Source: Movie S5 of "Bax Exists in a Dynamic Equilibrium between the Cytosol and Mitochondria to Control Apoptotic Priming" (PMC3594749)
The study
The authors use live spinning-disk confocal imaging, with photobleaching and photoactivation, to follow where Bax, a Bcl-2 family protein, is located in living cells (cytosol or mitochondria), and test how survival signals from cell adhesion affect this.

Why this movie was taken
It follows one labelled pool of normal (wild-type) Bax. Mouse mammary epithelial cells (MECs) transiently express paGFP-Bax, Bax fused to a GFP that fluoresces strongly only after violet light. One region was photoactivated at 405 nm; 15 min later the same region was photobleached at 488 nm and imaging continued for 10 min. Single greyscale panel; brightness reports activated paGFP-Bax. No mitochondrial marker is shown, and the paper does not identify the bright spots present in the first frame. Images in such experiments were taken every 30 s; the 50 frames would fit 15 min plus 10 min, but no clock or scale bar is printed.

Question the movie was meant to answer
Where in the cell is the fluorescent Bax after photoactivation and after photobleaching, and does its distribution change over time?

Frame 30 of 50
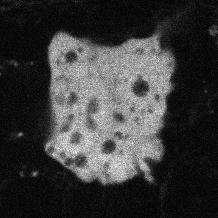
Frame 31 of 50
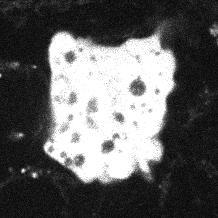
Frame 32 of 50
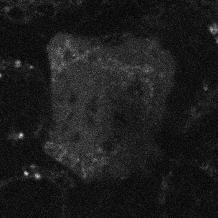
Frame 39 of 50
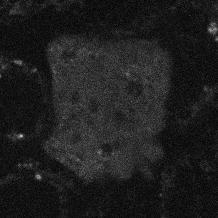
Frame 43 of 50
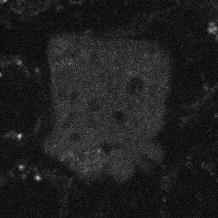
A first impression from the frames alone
Grains and threads uncovered by bleaching fade while the diffuse Bax signal rises. Seen: at frame 32 grains and short threads stand out at the margins farthest from the depleted area. The upper ones fade over about two minutes while the diffuse signal becomes even and slightly stronger. Known from other cells: Bax returns from mitochondria to the cytosol. Inference: mobile Bax was bleached while passing through the beam, leaving unbleached mitochondria-held Bax that then dissociates. The opposite trends make this more than simple mixing of soluble protein. Against certainty: a weaker grainy rim was present in frame 1, there is no mitochondrial marker, and focus drift or GFP dark-state recovery is possible.

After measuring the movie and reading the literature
Bleaching reveals mitochondrial Bax that soon lets go
In one cell, after most of the glowing Bax is bleached, faint threads near the upper edge fade within a few minutes while the haze evens out, probably the release of Bax from mitochondria that the authors filmed this cell to show.

Bax moves between cytosol and mitochondria. Here Bax was lit in one region, left fifteen minutes, then bleached in the same region. Soluble Bax passing through the beam was darkened; Bax held elsewhere should survive.

This is one cell with no mitochondrial marker, z-stack or paGFP-alone control, so the identity of its grains cannot be tested. What is seen: at frame 32 grains and threads stand out at the upper and lower-left margins. The upper ones fade, from 16.4 at frame 32 to 5.7 at frame 37, while the same mask in the nucleus-like centre stays at 6-8. Measures that tolerate moving grains also fall, but less, to about 0.7 by frame 37 while the centre rises to 1.1-1.2. The half-time near 75 s is therefore approximate. The lower-left corner keeps most of its structure (0.84-0.89), against a simple whole-cell release. Position and early focus were steady, but dark spots lose contrast after frame 35, so later fading is less secure. The frame 1 rim does not match the grains.

In four sister movies, 8 of 8 wild-type GFP-Bax panels fade with a fixed mask, but fixed masks also lose moving mitochondria. With a motion-tolerant measure 5 of 8 fall clearly, to 0.25-0.61; tBid, myrAkt and DKO panels do not. All four slow or blocked panels stay high: live S184V 0.83, fixed S184V 0.96, FAK inhibitor 0.91, K179M 1.25. This supports release, from one cell per condition.

The interpretation overreaches about the haze. In-plane signal rises 21% from frame 32 to frames 34-36, about 82,000 counts, and resolved grains lose only 12,800, or 16%. The rise is greatest at the bleach site and the farthest corner falls, as soluble mixing predicts, with some extra source: other planes, unresolved bound Bax, or GFP recovering from a dark state. Which one is untested. Opposite trends alone do not prove release; local loss of contrast, with the controls, is the useful evidence.

The finding is the authors' own. They write that paGFP-Bax associated with mitochondria within 15 min and then dissociated at a rate similar to GFP-Bax. Figure 2B shows these frames, and Figure 1 plots GFP-Bax decay with half-time about 70 s and a fixed control. Later papers treat Bax shuttling as established. I add a curve for one cell and a caution about its haze.

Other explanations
1. Soluble mixing alone: 10% for the grains, probably much of the haze. Radial equalisation is strong, but mixing does not itself make local threads.
2. Focus, movement or shape change as the main cause: 7%. Stable dark spots at f32-34 and shift under 1 px speak against; the ratio drift after f35 and the slower motion-tolerant decay speak for a contribution.
3. Acquisition bleaching: 2% for f32-37, since the diffuse signal rises; it probably explains the dimming after f35.
4. Dark-state recovery of GFP: untested; could add to the 21% net rise, not to falling grain contrast. PMC4169462 (abstract only) describes such FRAP artefacts.
5. Autofluorescent rim of frame 1: 1%, no correlation.

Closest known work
PMC3594749 (source; passages and figures opened): nearest, same cell and same claim. Left as new: only a grain-contrast curve for a cell shown there as pictures, and the budget of the haze. PMC9613888 (passages opened): paGFP and FRAP on Bcl-XL, Bcl-2, Bcl-W; restates that Bax shuttles. PMC5020405 (passages opened): VDAC2 and Bax retrotranslocation; treats the equilibrium as established. PMC5864878 (abstract only): modelling. Edlich et al. 2011: cited by the source, not opened.

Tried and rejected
Frame-32 mask: first point inflated by selection, replaced by a frame-33 mask. Fixed masks for comparing cells: moving mitochondria leave the mask (K179M falls to 0.46 fixed-mask but rises to 1.25 motion-tolerant), so a check replaced them. Correlation with pre-bleach frames: set by dark holes; without them 0.29 (upper) and 0.0 (corner), so it cannot show that the threads existed before the bleach. Whole-region band-pass SD: shot noise. The labels ABT and S184V printed for mmc4 in a check were my error; by movie order and legend it is Movie S3 (DKO, Bim/PUMA, DKO+tBid).

